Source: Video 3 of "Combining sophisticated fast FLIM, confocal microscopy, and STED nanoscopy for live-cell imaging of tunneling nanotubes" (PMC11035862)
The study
The authors develop low-light, fluorescence-lifetime-based imaging with red/near-infrared dyes to film tunneling nanotubes (TNTs), thin processes connecting distant cells, in living cultured H28 human pleural mesothelial cancer cells. H28 cells form TNTs spontaneously; the longer, thicker type is called TNT1.

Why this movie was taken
It is a triple-label confocal time-lapse of a TNT1 and a cell body, with no drug treatment described. Yellow is LBL-Dye M715 (mitochondria), magenta is SiR700-Act (actin) and red is SPY620-DNA (nuclei). Verapamil was included during actin staining to improve dye loading. All three dyes were excited at 618 nm, collected on one detector and separated computationally by lifetime, so some colour mixing or noise is possible. Single panel, 40 frames, one image every 30 s, about 20 min in total, at 37°C and 5% CO2. No clock, scale bar or labels are visible in the frames supplied, so the TNT1 is not marked.

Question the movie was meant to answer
How do mitochondria behave within a living TNT1 and the adjoining cell body over the recording?

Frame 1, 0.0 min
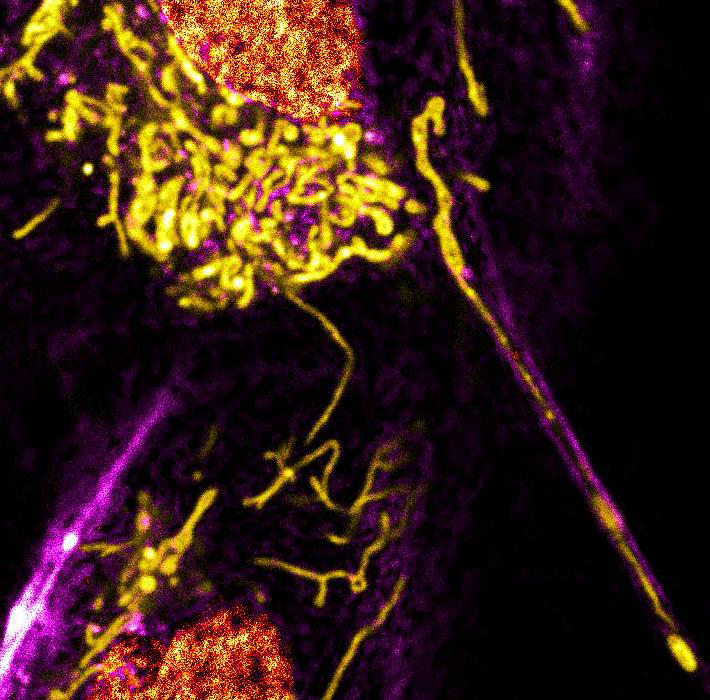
These H28 mesothelioma cells can build tunneling nanotubes, thin membrane processes that link distant cells. In other work on H28 cells, the thicker TNT1 type contains microtubules as well as actin, and mitochondria move along it [PMC6180646]. The movie asks whether mitochondria in such a tube move, stretch or stay put compared with those in the cell body.

The likely TNT1 is the long, straight process leaving the side of the upper cell. SiR700-Act marks filamentous actin along its shaft, and M715 shows that mitochondria already occupy much of its length. They are drawn out into a thread narrower than most body mitochondria, with a swelling partway along and a bulbous distal end. That shape fits a tight tube, perhaps with pulling along it, but one frame cannot show movement or direction, and the partner cell is out of view.

Near its nucleus, the upper cell packs mitochondria into a dense, looping network. Toward the second nucleus, mitochondria are sparser and branched, and a fine tubule spans the space between the two groups, so either cell could own it. A thick actin bundle runs alongside the sparser group, probably a contractile or edge cable. Both nuclei look interphase, without condensed chromosomes. Actin-assigned puncta among the mitochondria may be vesicles or imperfect lifetime separation.

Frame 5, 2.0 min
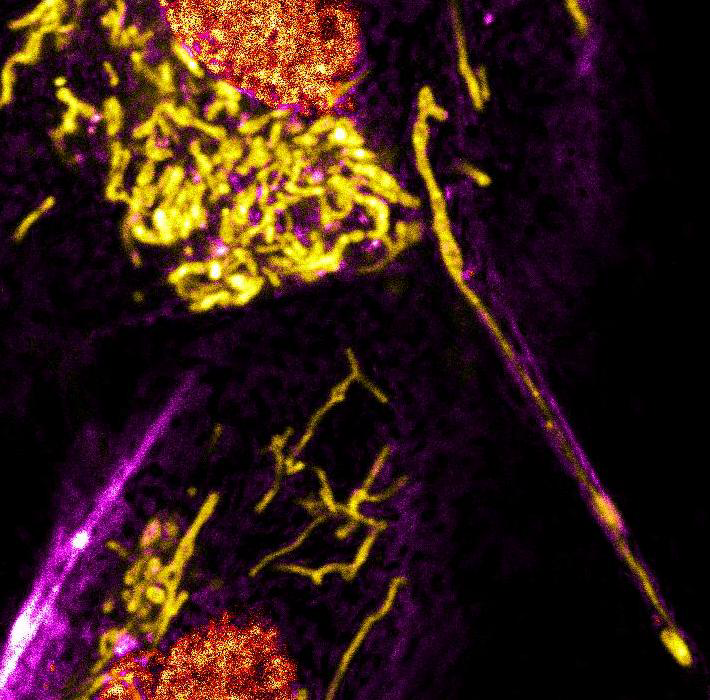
The cell body's mitochondria are being remodelled within tens of seconds, while the larger mitochondria in the likely TNT1 hold their place. Along the tube, the M715-labelled thread keeps its swelling and distal bulb at nearly the same positions, the bulb even edging back slightly, so there is no net transport of them yet. Tiny beads on the thread do edge outward, and the end inside the cell changes as its hook partly straightens. The distal part may be anchored or held by the narrow tube.

Between 0.5 and 1.0 min, the fine tubule loses its stretch nearest the perinuclear network, through retraction, fission or leaving the focal plane; the remaining end is forked by 2 min. What remains stays with the branched mitochondria of the lower cell, so the tubule probably belongs to that cell, lying partly under or over its neighbour. A thin, straight tubule also shoots toward the second nucleus, then shortens and curves, as expected if a motor pulls and membrane tension recoils.

The perinuclear network reshuffles but stays crowded against a faint actin-marked border, probably the cell's edge.

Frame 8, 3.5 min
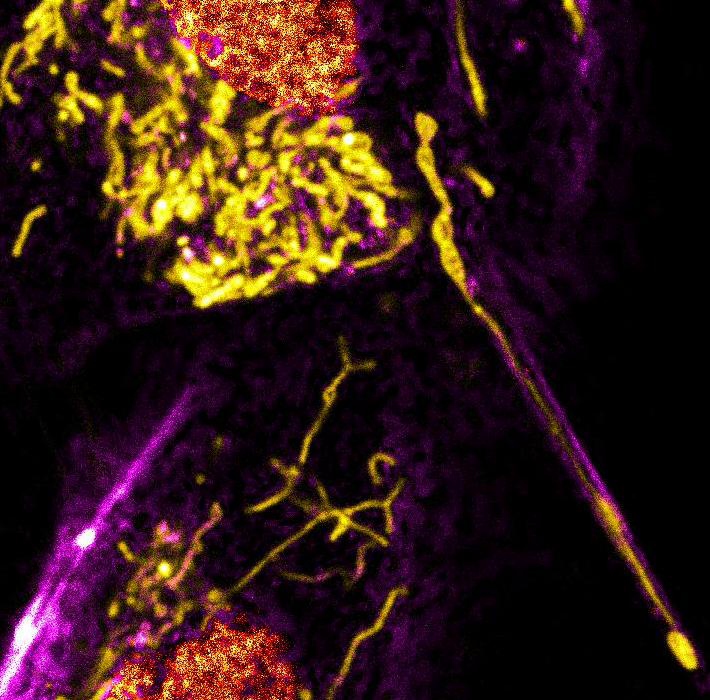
The mitochondrion threading the likely TNT1 is pulling in its cell-body end while its part inside the tube stays put. The hook collapses into a blunt knob, which moves toward the tube mouth until about 3 min and then stops. Behind it, the thread thickens into beads. The mid-tube swelling barely moves and the distal bulb shifts only slightly outward, so this looks more like slackening or shortening of the free end against a held distal part than transport along the tube. Bead-forming constrictions could precede fission, but no break is visible.

In the lower cell, a thin tubule again reaches the mitochondria beside the nucleus by 2.5 min. This time it stays straight through 3.5 min, suggesting continued pulling or a tether there, perhaps fusion. A neighbouring branch, by contrast, curls into a hook, probably after losing tension. At the perinuclear network's margin, another fine tubule extends and vanishes within about a minute, consistent with brief motor pulling, though it could have left focus.

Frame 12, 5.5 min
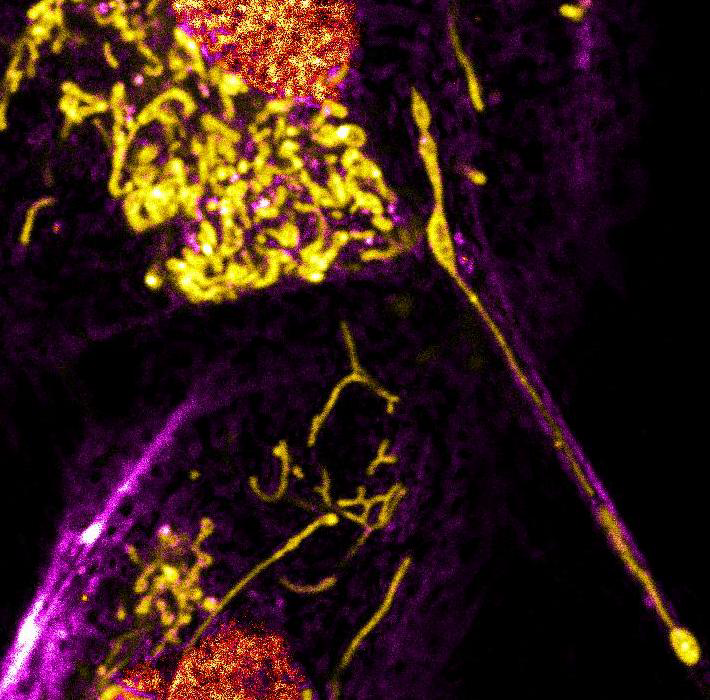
The mitochondrion threading the likely TNT1 reverses at its cell-body end: the knob that had withdrawn toward the tube stretches back into the cell and tapers to a point by 5.5 min. A motor pulling on that tip would explain the shape. The beads behind it partly merge into a larger swelling at the tube mouth, so the beading did not lead to fission there, and the earlier shortening was not steady entry into the tube. Inside, a small bead on the thread slides outward by about a third of the distal bulb's length, and the mid-tube swelling spreads toward the bulb, which itself rounds up almost in place. Contents of the tube are therefore moving, but slowly. A narrow gap now seems to separate the thread from the mid-tube swelling, perhaps fission or separate mitochondria end to end, though the signal there is faint.

In the lower cell, the forked tubule loses its connection between 4.5 and 5.0 min, and both sides then curl, as expected if fission releases tension. The tubule beside the nucleus kinks at 5.0 min and smooths again by 5.5 min, ending in a bulb; its fusion with the neighbouring branches now looks doubtful. The perinuclear network keeps rearranging without dispersing.

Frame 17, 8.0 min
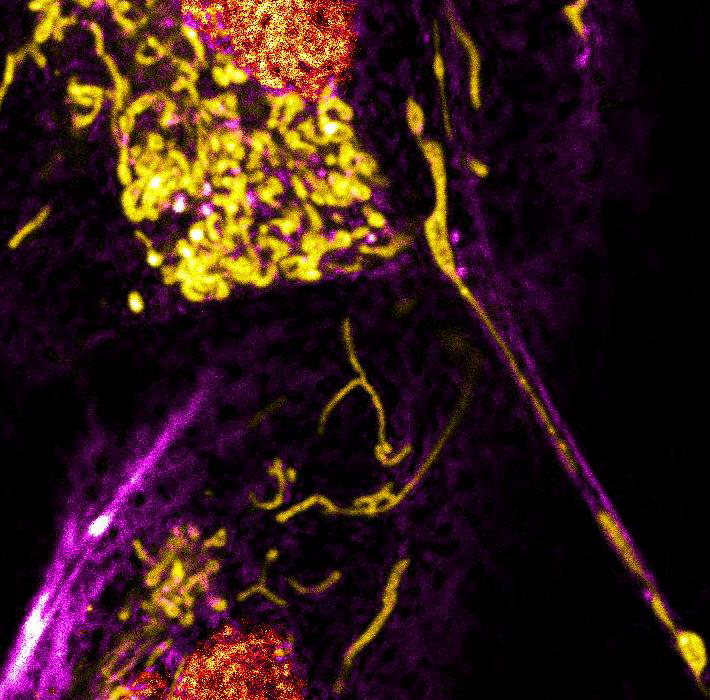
The upper cell is reshaping and probably dividing mitochondria at both ends of the likely TNT1, with little net transport. In the cell, the pulled-out point rounds into a bead; by 8.0 min only a thin neck joins it to the thickened thread, perhaps a fission site. A fine, beaded tubule reaches down beside it from 7.0 min, and its tip partly withdraws by 8.0 min while the bead stays near its place.

Inside the tube, the thread's tip draws back toward the cell, widening the gap before the mid-tube swelling. From 7.5 min a second gap opens beyond the swelling, which has lengthened, and a short segment now lies between it and the distal bulb; a SiR700-Act spot, perhaps a vesicle, sits in that gap. Either a single mitochondrion is breaking into segments, or separate ones that touched end to end are parting. Swelling and bulb shift outward only slightly.

At the perinuclear network's corner, a bright bulb stretches into a dumbbell at 6.0 min and is two bodies by 6.5 min, consistent with fission.

The lower cell shows the opposite: the forked tubule's severed arm lengthens by 6.0 min as the nearby fragment disappears, so they probably fused. The branched mitochondria then send a long, faint tubule toward the tube, probably motor-driven, while the tubule beside the nucleus shortens and becomes a small branched piece.

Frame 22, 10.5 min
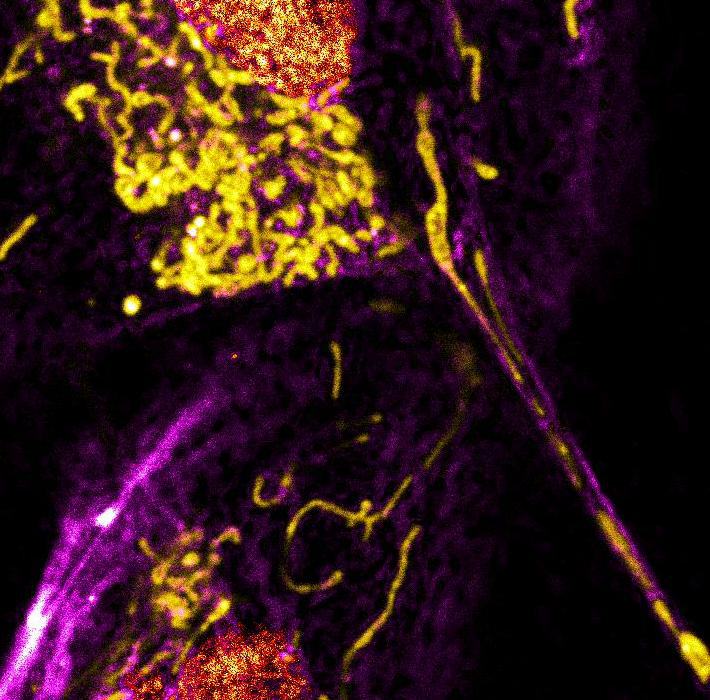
The upper cell now moves a mitochondrion into the mouth of the likely TNT1, the first clear transport toward the tube in this movie. At 8.5 min a fine tubule, probably the beaded one that lay beside the thread at 8.0 min, is farther down, and by 9.5 min its rear end has reached the mouth. The rear then nearly stalls while the body lies alongside the resident thread between actin-marked edges. Fast, directed travel followed by a pause suggests microtubule motors slowed by the narrowing or crowded entrance. Inside the tube, the resident thread itself shows a gap from about 9.0 min, with short, beaded pieces beyond it, through fission, thinning or focus. The mid-tube swelling and distal bulb barely move, though the bulb elongates.

The suspected fission neck in the cell body fills in by 8.5 min, so that mitochondrion stayed whole.

In the lower cell, the forked tubule abruptly breaks up at 10.0 min, leaving a short rod and fading pieces, through fission or loss of focus. By 10.5 min a gap also separates the branched mitochondrion from its long, faint tubule. Its other end curls toward the fragment near the nucleus and appears continuous with it, probably fusion.

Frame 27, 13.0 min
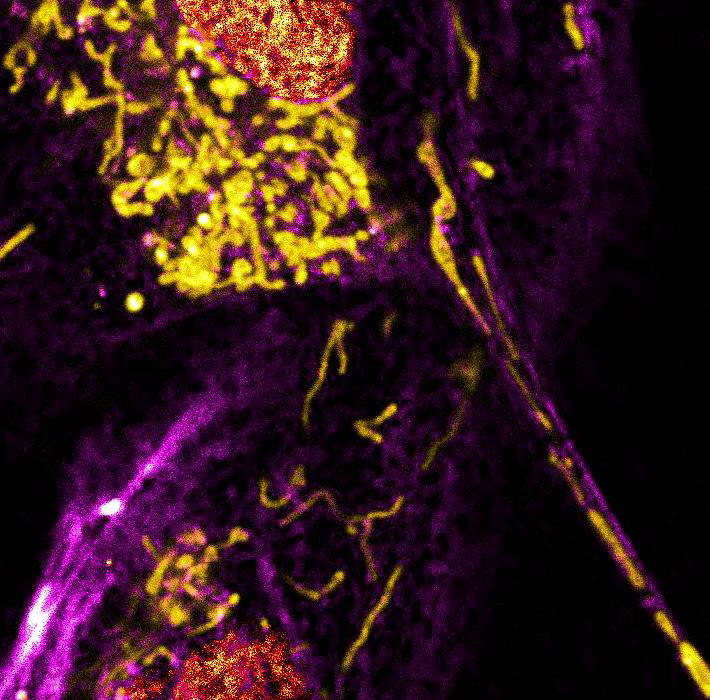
The mitochondrion that reached the mouth of the likely TNT1 has stalled: its rear holds almost the same place from 10.5 to 13.0 min, beside the resident thread. Its fast approach and prolonged stop suggest that it has lost motor drive, become tethered, or met resistance at the crowded entrance. The resident's cell-body end kinks into a loop without advancing, perhaps compressed or slack.

Inside the tube, the break in the resident thread closes by 11.5 min as it meets the piece beyond, probably by fusion or overlap, and its tip then reaches farther out. A small bead ahead of it slides outward by about a third of the distal bulb's length. The mid-tube swelling hardly travels, but the segment and bulb beyond it creep outward, so the gap on the swelling's far side widens. This is slow movement of several bodies in one direction.

In the lower cell, the connection I called probable fusion breaks by 11.0 min, so it was brief or merely overlap. Nearby, a newly visible tubule approaches the short rod and joins it end to end by 12.5 min, and two other fragments form a V by 13.0 min, both probably fusions.

The perinuclear network forms a thin bridge along its margin, lost by 13.0 min, and shows more rounded bodies. Fission, light stress or a focus shift could explain the rounding.

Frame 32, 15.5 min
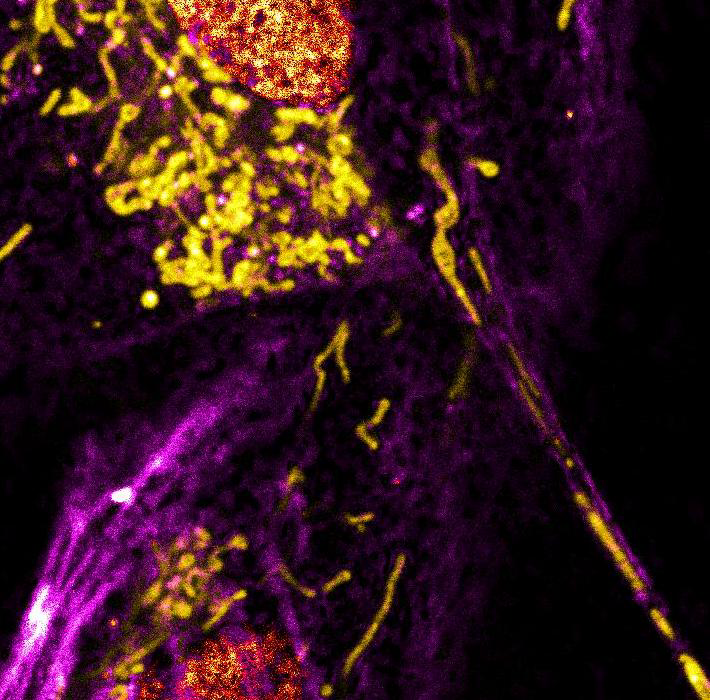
The mitochondria at the mouth of the likely TNT1 are probably dividing or being drawn very thin, and part of the newcomer seems to move on into the tube. It loses its middle by 14.0 min: a short rear piece stays at the mouth, while a thin strand, probably its front part, lies farther in and creeps outward by about half a bulb length to 15.5 min. By then the resident's thick cell-body segment ends in a point, with little M715 signal before the next strand. Fission under tension fits, but so does thinning or a focus change. Its loop opens into a wave, suggesting released compression. A SiR700-Act cluster appears beside this wave from about 14.0 min.

Deeper, the distal bulb shifts outward by about a quarter of its starting length and a gap opens behind it, while the mid-tube swelling stays.

In the lower cell, the branched mitochondria fade to a small fragment by about 14.0 min, through breakup or loss of focus. The curved mitochondrion near the nucleus, which had persisted for several minutes, kinks and parts into two arms by 14.0-14.5 min, probably fission. The forked tubule bends into a nearly closed loop by 15.0 min, then reopens, arguing against lasting fusion. The perinuclear network splits into looser clusters joined by a fine tubule, yet stays beside the nucleus.

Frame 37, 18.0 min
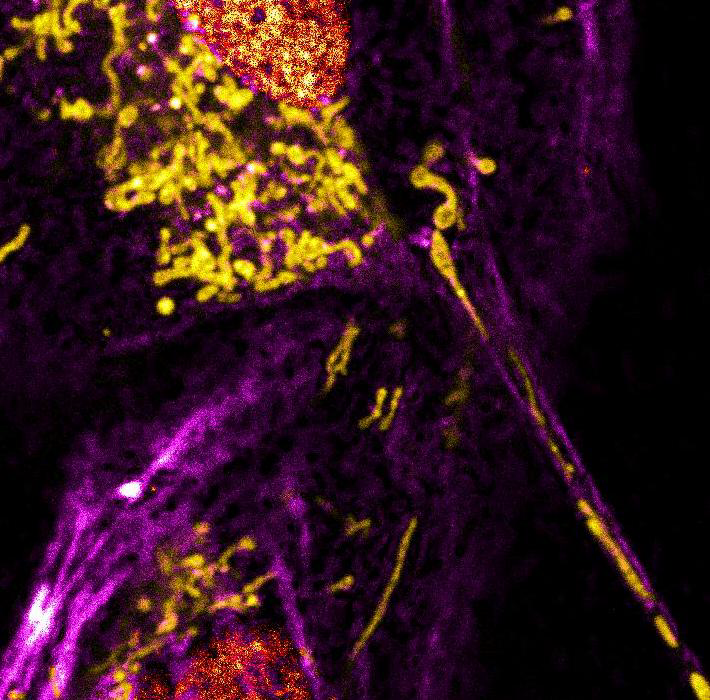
The upper cell probably divides the resident mitochondrion at the mouth of the likely TNT1. Between 17.0 and 17.5 min its thick, wavy body narrows at one point. By 18.0 min a curled piece lies in the cell, nearly or fully parted from a teardrop whose tail tapers into the mouth. The tail's taper and the curling of the other piece fit fission releasing tension, though a neck too thin to see could remain. A SiR700-Act cluster lies beside the constriction as it narrows. In other cells actin marks mitochondrial fission sites [PMC11245118], but this cluster is larger than the neck and could be a vesicle or chance neighbour.

The newcomer's rear piece backs out into the cell from 16.0 min, then lies against the curled piece, so its stall was not a lasting tether. Motors pulling toward the cell centre, or recoil after it broke, could explain this. Deeper in the tube, the distal bulb makes its fastest advance so far, about half its starting length outward, while the others creep, widening the gap behind it; tube movement could contribute.

In the lower cell, a bent tubule folds into a U and becomes two parallel rods by 17.5 min, consistent with fission at the bend. The long tubule beside the nucleus straightens and slides away from it, probably motor-driven.

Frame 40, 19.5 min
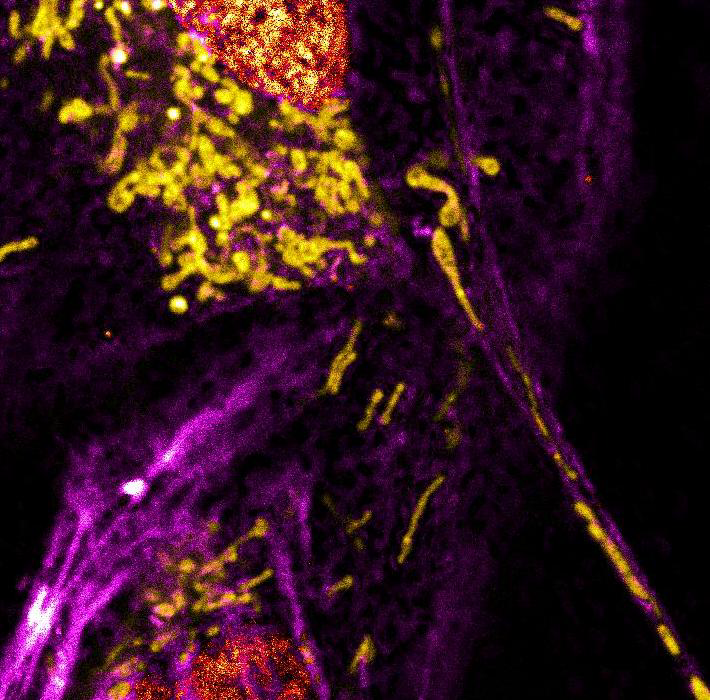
The lower cell stretches its long mitochondrion beside the nucleus until it divides. At 18.5 min the tubule is longer and thins toward its rear; by 19.0 min it is two pieces. The front part then slides farther from the nucleus, while the rear curls and shrinks to a stub, as expected if a motor pulls the front against a held rear and fission releases the tension. The two parallel rods remain apart, supporting their earlier division.

At the mouth of the likely TNT1, a clear gap parts the curled piece from the teardrop at 18.5 min, which strengthens the case for fission, although their ends lie close together again by 19.0 min. The teardrop's tail ends more abruptly, with a gap before the next strand. A faint, beaded tubule again comes down through the cell toward the mouth at 19.0-19.5 min, perhaps another mitochondrion on the route the first newcomer took. Deeper mitochondria barely move over these last 1.5 min.

The recording thus ends with mitochondria being remodelled near the tube's entrance and creeping slowly outward inside it: the distal bulb has advanced by about its own starting length in all, and its front has left the field. No transfer to a partner cell is visible, and what drives the slow movement remains untested.

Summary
Two neighbouring H28 cells kept remodelling their mitochondria for 20 min, while those deep in the likely TNT1 moved slowly outward and became segmented. At 0.0 min, M715 marked a nearly continuous thread along this actin-lined tube, with a mid-tube swelling and a distal bulb. Its cell-body end shortened by 3.5 min, stretched by 5.5 min and later rounded. From 8.5 to 9.5 min, a second mitochondrion moved to the tube mouth. It stalled there and lost its middle by 14.0 min; its front part probably crept on into the tube, and its rear piece backed out from 16.0 min. The resident mitochondrion probably divided at the mouth between 17.0 and 18.5 min. By 19.5 min the tube held a row of separate segments.

In the lower cell, tubules extended, curled, joined briefly and broke, including one that split beside the nucleus at 19.0 min. Motor pulling against anchors, with fission and fusion, would explain these changes: in other cells kinesin KIF5B pulls out such tubules [PMC7478960] and tension can drive their fission [PMC10998583]. Neither motors nor fission proteins were labelled here. The upper cell's perinuclear network became looser, with rounder bodies.

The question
The movie answers partly. Inside the likely TNT1, the rear of the mid-tube swelling stays near its place while its body lengthens about 2.5-fold. The distal bulb advances by about its own starting length, mostly after 13 min, and a small bead ahead of the resident thread by about one and a half bulb lengths (0.0–19.5 min). The two nuclei shift in opposite directions, so stage drift does not explain this, but stretching of the tube could contribute. Fast transport appears only at the mouth, where a newcomer arrives, stalls and partly reverses (8.5–16.0 min). In the cell bodies, mitochondria change shape and connections within tens of seconds (for example 18.5–19.0 min). Transfer between cells is not shown, because the distal end leaves the field and the partner is unseen. Apparently a single focal plane and falling M715 signal leave fission unproven, and the TNT1 is my identification.

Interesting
1. The tube's mitochondrial thread becomes segmented and creeps outward (0.0, 10.5 and 19.5 min). Tension or confinement might promote fission, and slow motor drive or tube stretching might move the pieces. I am confident of the gaps and the outward creep, but only moderately confident that the gaps are breaks; one near the mouth opened and closed again (9.0–11.5 min). In another TNT1 filmed in the same study, a round mitochondrion also crept along the tube over 20 min. Matrix photoactivation would test continuity, blocking Drp1 would test fission, and a membrane label or nocodazole would separate tube movement from microtubule transport.

2. The perinuclear mitochondria round up and their M715-marked area falls by about a third. This could be stress from light, dye or verapamil, normal remodelling, or partly dye bleaching and focus. I am fairly sure of the looser, rounder look, but no clear increase in width could be shown. Varying light dose, omitting verapamil, recording z-stacks and measuring membrane potential would separate these.

3. The lower cell's actin bundle spreads into several fibres, and a bright SiR700-Act spot on it moves steadily toward the tip (0.0–19.5 min). A second fibre also appears beside the nucleus from about 10 min. SiR700-Act signal rises two- to four-fold across both cells, so continued dye loading could make faint fibres visible. The spot could be a contractile node, an adhesion or a vesicle carried by the reshaping cable. I am confident of the movement but not of its identity. Labelling myosin II and paxillin, inhibiting myosin, and a genetically encoded actin marker would help.

